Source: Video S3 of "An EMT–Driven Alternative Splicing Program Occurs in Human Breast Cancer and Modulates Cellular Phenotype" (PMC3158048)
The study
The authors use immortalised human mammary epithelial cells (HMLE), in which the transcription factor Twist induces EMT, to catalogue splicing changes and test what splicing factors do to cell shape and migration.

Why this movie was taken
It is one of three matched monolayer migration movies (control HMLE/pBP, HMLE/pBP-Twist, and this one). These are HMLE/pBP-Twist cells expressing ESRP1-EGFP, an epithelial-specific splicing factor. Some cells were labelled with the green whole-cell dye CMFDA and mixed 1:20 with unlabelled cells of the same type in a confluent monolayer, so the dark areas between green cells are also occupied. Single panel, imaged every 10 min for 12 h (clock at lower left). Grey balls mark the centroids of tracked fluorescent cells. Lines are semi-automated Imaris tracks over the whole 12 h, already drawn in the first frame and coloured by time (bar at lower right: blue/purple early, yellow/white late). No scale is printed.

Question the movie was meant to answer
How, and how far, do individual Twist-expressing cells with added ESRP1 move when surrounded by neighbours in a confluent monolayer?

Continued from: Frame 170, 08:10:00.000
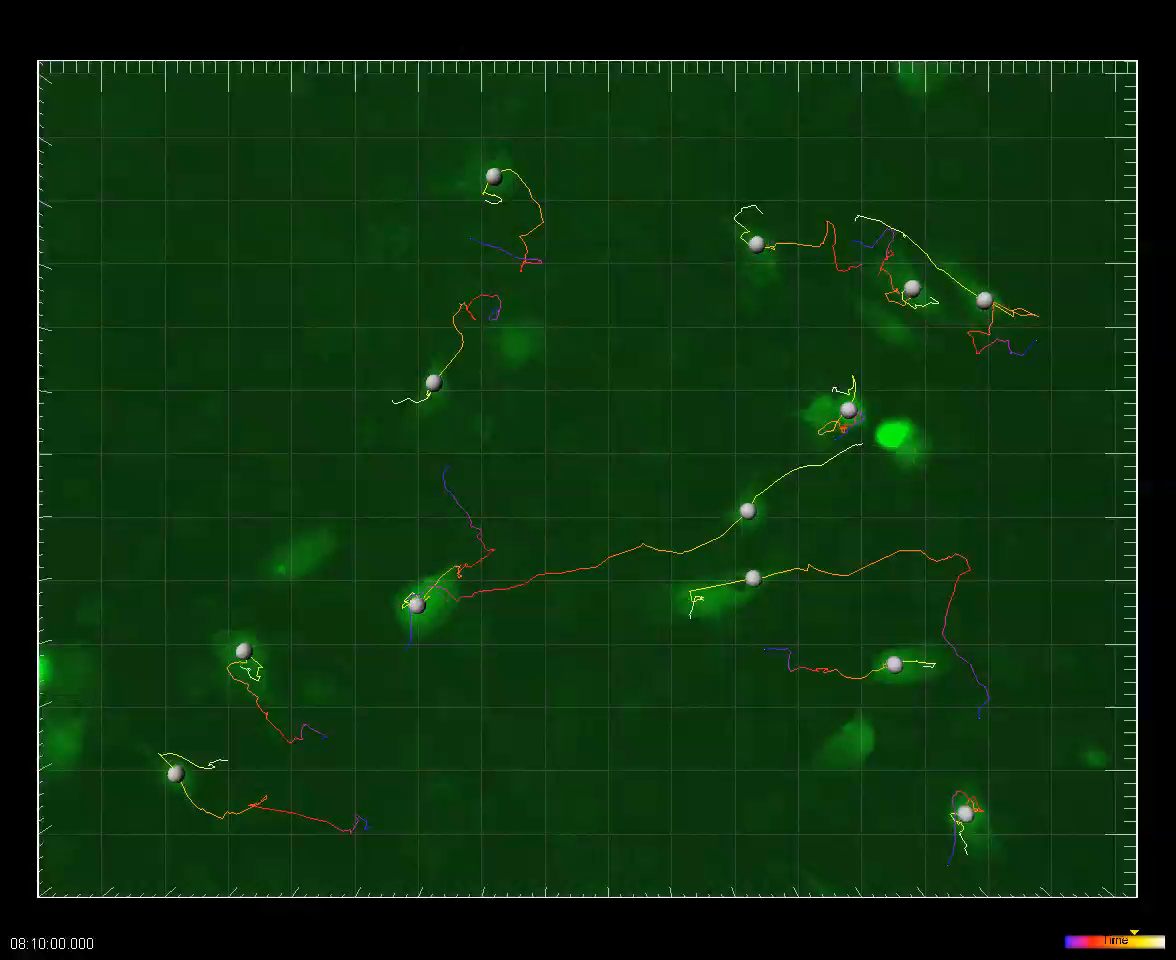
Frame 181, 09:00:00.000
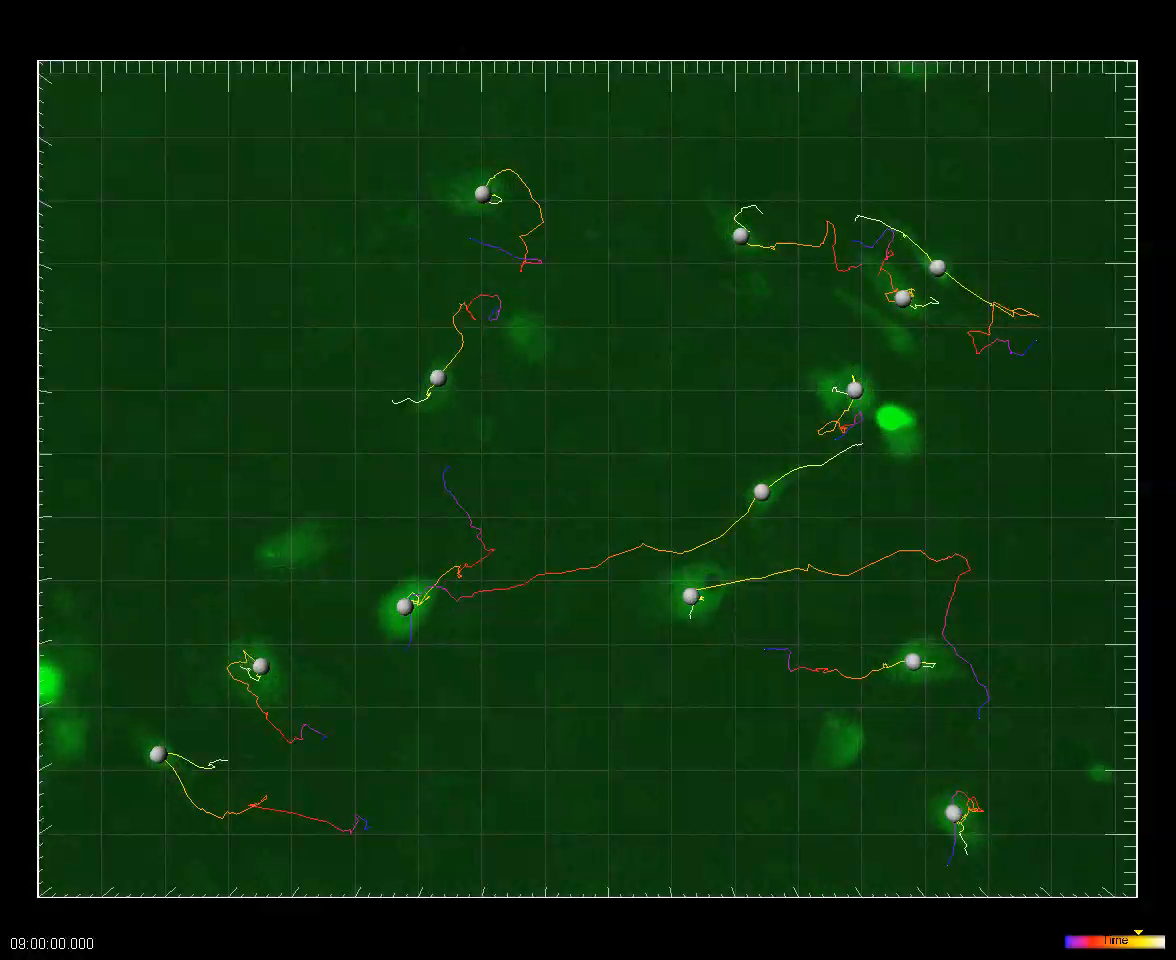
The cell at right draws in the rest of its trailing half and loses its elongated, front-rear shape. It stays stretched until 08:20; in the next image, at 08:50, it is a broad, nearly round cell whose front has barely advanced. Rear adhesions probably let go without much new protrusion ahead, but nothing was imaged in those 30 min, so whether this was a snap or a slow retraction is unknown. Its earlier rear release was therefore incomplete, and the large track step is partly the centroid catching up with the body.

The former spindle cell moves fastest in the first 10 min, then slows, while a dim untracked cell below it stretches into a long spindle roughly parallel to its path. The triangular cell compacts only slightly and stays elongated; mild contraction is enough to explain this, and it has not rounded.

After 08:20 the later divided pair and the very bright cell shift the same way, and the small cell on the longest track creeps in a similar direction, so local coupling is possible. The two lower-left tracked cells still move oppositely, so any coordination with ESRP1 added remains local.

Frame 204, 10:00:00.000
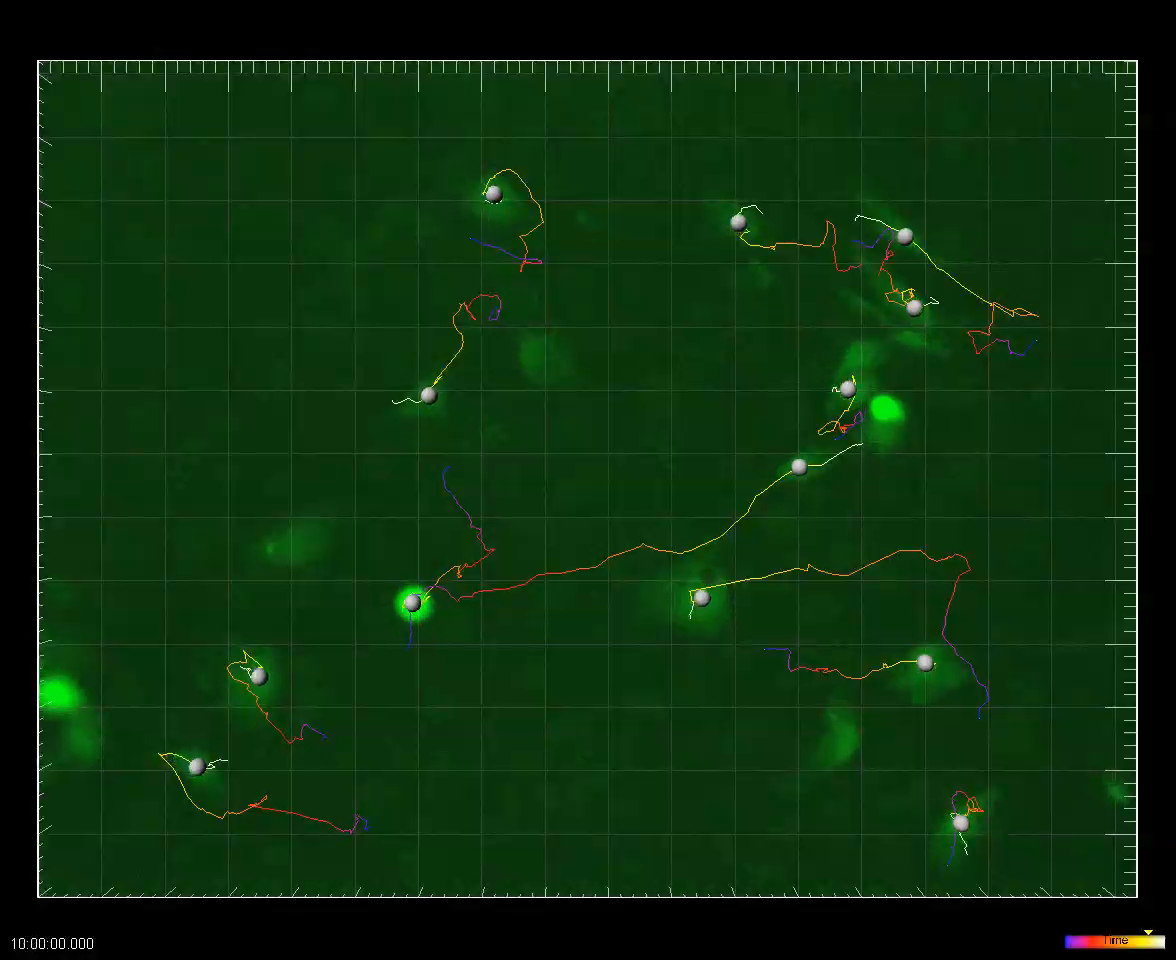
The triangular cell has most likely entered mitosis. It is still oval with a short taper at 09:20; by 09:30 it is a bright, smooth sphere, and it stays round in nearly the same place through 10:00. Cortical actomyosin tension and partial loss of substrate adhesion probably drive this, as suggested for the earlier dividers, but no furrow is visible yet.

The later divided pair's signal stretches out and partly separates, consistent with one daughter moving away from the other. The track's centroid vanishes at 09:30 and returns lower down, so that step may be a tracking switch rather than a reversal.

At the left edge, an intensely bright untracked cell crawls into view and by 10:00 touches the dim untracked cell below it, which lies where its path leads.

The small cell on the longest track travels steadily, then stops after 09:50 near the very bright cell. The former spindle cell advances in a burst before 09:30, then stalls. The lowest lower-left cell turns back, fastest between 09:40 and 09:50. With ESRP1 added, neighbours still start and stop individually.

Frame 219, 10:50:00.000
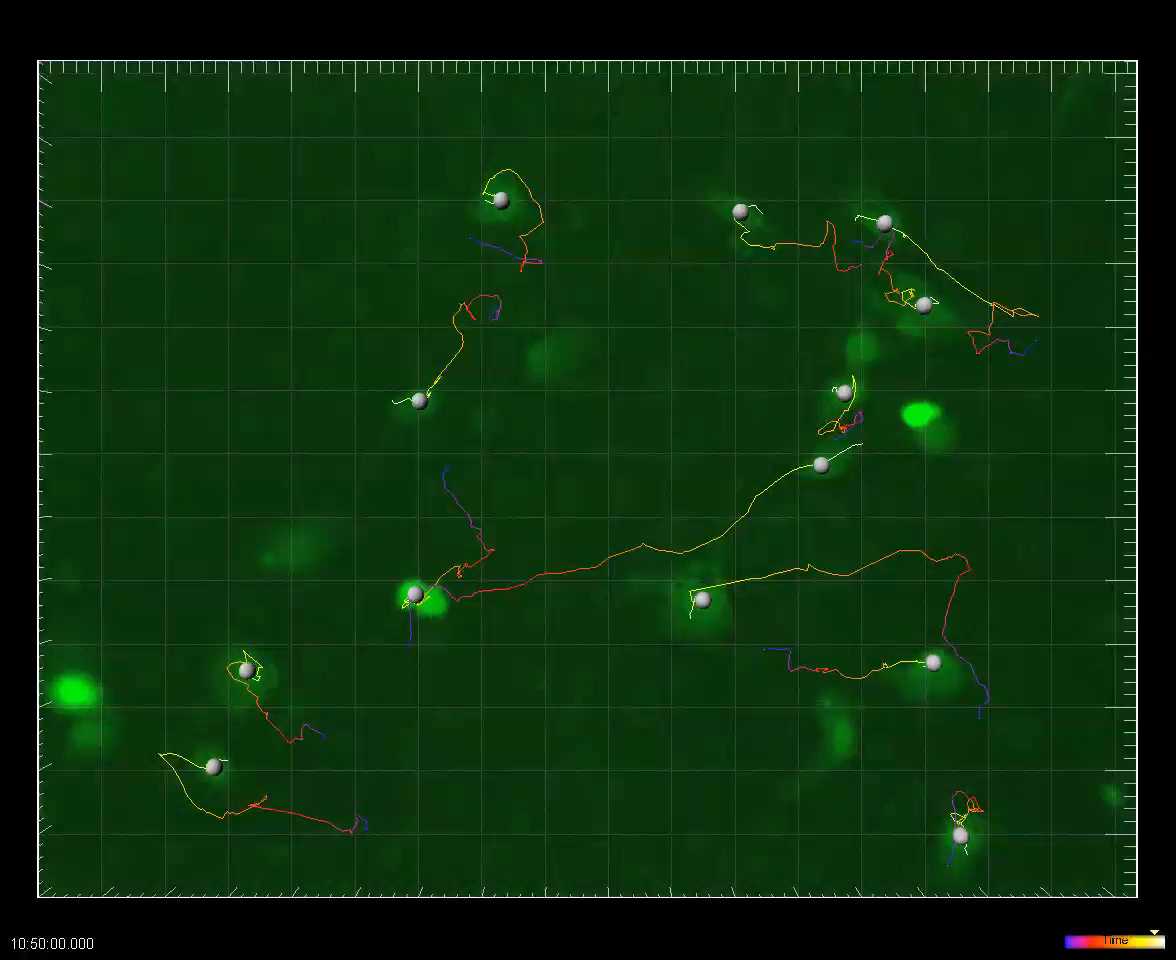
The triangular cell has divided, confirming that its rounding was mitotic. At 10:10 it is still one body but already oval, so anaphase elongation had probably begun; by 10:20 two bright lobes lie side by side, about 50 min after it became a sphere. Most furrow ingression by the actomyosin ring therefore fits within that 10 min interval. The daughters part roughly across the cell's last crawling axis, so that axis did not set the division plane in a simple way. The untracked daughter stretches outward at 10:20, then becomes more compact against her sister by 10:50, so respreading is incomplete. The track follows one daughter, so its steps partly reflect segregation.

The later divided pair now forms two bodies with a widening gap, strengthening that division too.

The very bright cell moves away from this pair, mainly between 10:20 and 10:40, accompanied by a dim patch that could be its own thin edge or a coupled neighbour. The small cell on the longest track creeps steadily the same way, so local coupling is possible. The former spindle cell, however, restarts in the opposite direction after 10:20, and the cell at right stays broad and stalled. With ESRP1 added, no sheet-wide flow has emerged.

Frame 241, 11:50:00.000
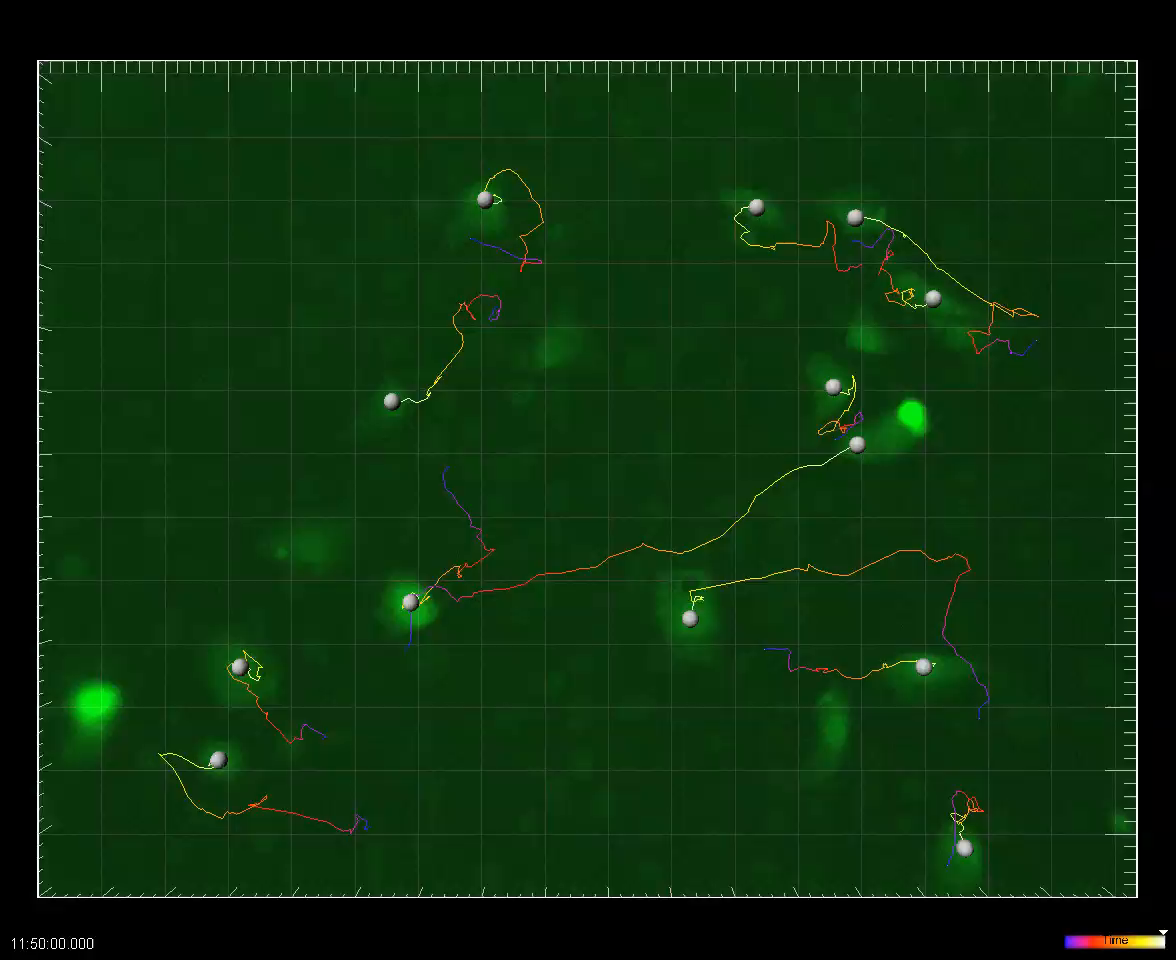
The triangular cell's daughters are respreading. They stay bright and compact through 11:30, then by 11:50 dim into a broader patch, as expected when cortical tension falls and adhesions reform. Their signals overlap, so I cannot say whether a junction holds them together.

The small cell on the longest track creeps toward the very bright cell, slowing after 11:20, and a dim band now bridges them. That signal has shifted around the bright cell since 10:50, so it may be a repositioned protrusion or an overlapping neighbour; adhesion is unproven.

The cell at right turns roughly perpendicular to its old path, mostly after 11:20, and lengthens that way, suggesting repolarisation. The former spindle cell and the nearest tracked cell ahead of it converge, while the first division's tracked daughter steadily leaves her probable sister.

Over nearly 12 h, long runs coexist with looping, local paths. Individual motility therefore persists with ESRP1 added; whether ESRP1 raises or lowers it cannot be read from these cells alone.

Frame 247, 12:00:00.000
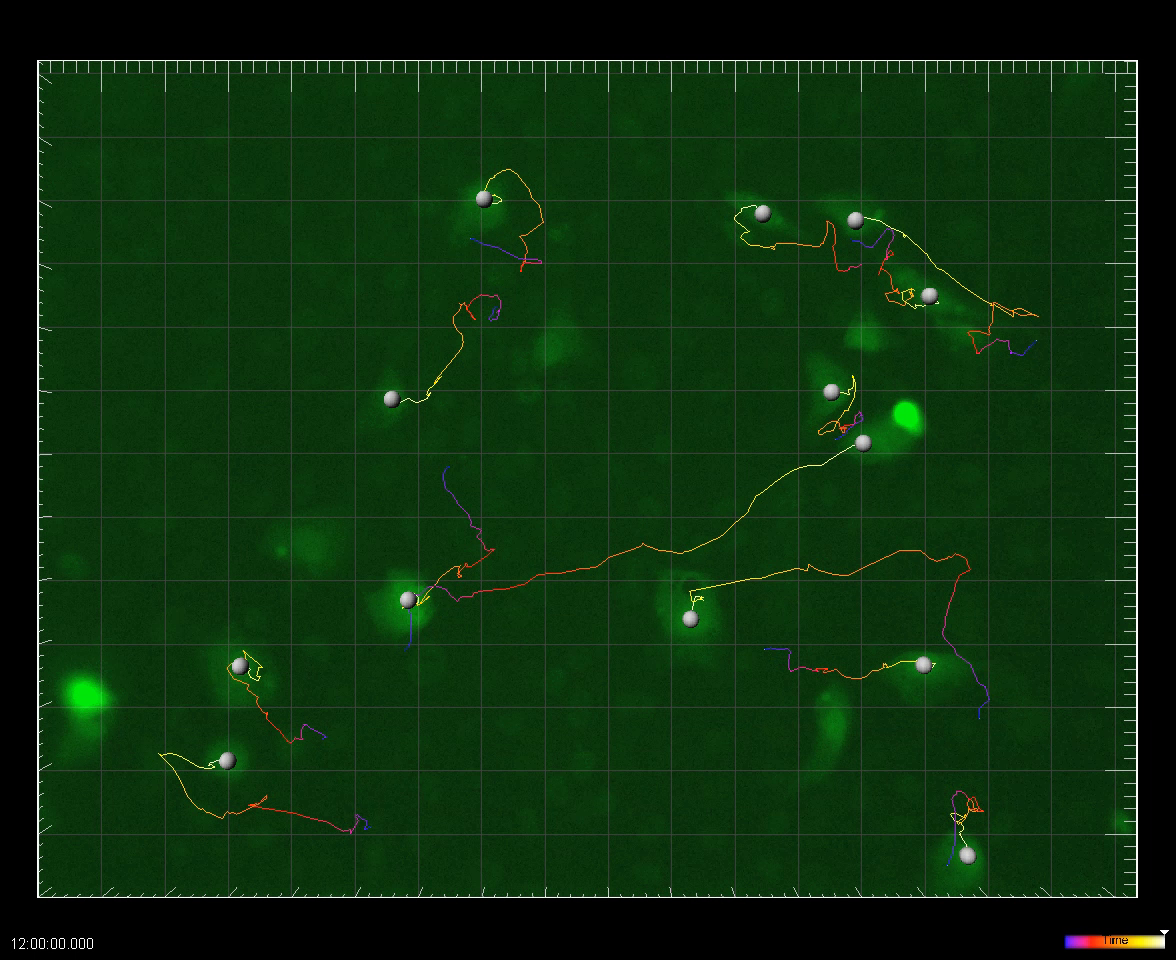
The triangular cell's daughters carry on leaving mitosis: within this last 10 min their shared signal dims and widens, mainly away from the bright remaining core, so at least one is rebuilding adhesions and flattening. I still cannot separate their edges.

The intensely bright untracked cell at lower left, which entered from the left edge, shifts away from a dim patch at its lower side. That patch is most likely the dim neighbour it met by about 10:00 and then overlapped, rather than a rear still held by adhesions, so it has been crawling over or under another labelled cell. The lowest tracked cell there moves the other way, while the one above it stays put. Below the tapered cell, the elongated neighbour lengthens a curved process with little body movement. The small cell on the longest track and the very bright cell beside it edge closer; adhesion remains unproven.

Over 12 h, the longest run carried one cell many body lengths past its neighbours, while others looped near their origins. Twist cells with added ESRP1 thus keep individual, intermittent motility with no sheet-wide flow; these cells alone cannot show how ESRP1 changes it.

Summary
These Twist-expressing mammary cells crawl one by one through a confluent layer with ESRP1 added. Each cell extends a front, then hauls its body in and frees its rear, probably through Rac/Arp2/3-driven actin and myosin II. The cell at right shows this best: its rear releases by 04:40, a broad front spreads by 05:20, and its body surges in by 05:30; the small cell on the longest track steps the same way at 05:10–05:20. Runs alternate with pauses, turns and reversals. Two cells slip past each other (02:20–03:20) and part, one reversing, and other labelled cells overlap and separate again without dividing, as the elongated pair at lower right does by 06:00. Three cells divide: the first by 01:10, a second by 07:00, and the triangular cell by 10:20, after about 50 min as a sphere. Some neighbours briefly drift together (08:20–09:00, 10:20–10:50), but no sheet-wide flow appears. Seven 10 min points are missing (03:00, 05:00, 06:10, 07:30, 08:30, 08:40, 10:30), so some sudden steps span 20–30 min.

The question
How they move is answered fairly clearly: individually, intermittently, on different headings, passing their neighbours. Nearby cells' hourly headings are uncorrelated (mean cosine about −0.1). How far is answered in relative units, since no scale is printed. In median cell diameters, three of thirteen tracked cells end within one of their first tracked position, seven at about two to three, the former spindle cell at about four, the cell at right at about six and the longest runner at nearly ten. Divisions and centroid jumps contaminate some paths.

The matched movies suggest what ESRP1 changes. If the grid means the same distance in all three, as the similar size of rounded cells supports, median net displacement is 0.8 grid squares for Twist cells, 2.2 here and 3.1 for control cells. Control neighbours share headings (mean cosine about 0.8; stage drift not excluded), but Twist cells hardly do (about 0.2). Added ESRP1 therefore goes with farther travel than Twist alone, toward the control distance, without the control's coordination. This is one field per line and 13–16 tracks each, so it suggests an effect rather than proving one.

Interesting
1. Distance recovers but coordination does not. Twist cells may stall because contact turns them back: in neural crest, E-cadherin suppresses contact inhibition of locomotion through p120 and Rac1 (PMC4552721), and p120 (CTNND1) is an ESRP1 splicing target (PMC10729575). Changed p120 splicing might let these cells slip past one another. The behaviour is moderately clear; the cause is a guess. Forcing the epithelial or mesenchymal p120 isoform in Twist cells and scoring collisions would test it.

2. Sister cells separate. After the 01:10 division, the two probable daughters touch at 02:20 but end more than three cell diameters apart. In the control movie, several adjacent labelled cells travel side by side for hours, so junctions may remain weak here despite ESRP1. I am fairly sure of the separation, less of the cause. Junction-labelled E-cadherin, with sister separation scored in all three lines, would test it.

3. One small cell outruns the rest. This could reflect its ESRP1 or Twist level or a naturally persistent polarity; it is one cell, so the cause is a guess. CMFDA masks EGFP, so a far-red dye would allow ESRP1-EGFP level to be compared with persistence in many cells.

4. Rear release may limit speed. Stretched rears precede advances at 04:30–04:40 and 07:00–07:40, but between 08:20 and 08:50 the rear retracts with little advance, so release alone is insufficient. My confidence is moderate. Paxillin and myosin imaging, with local myosin inhibition, would test it.

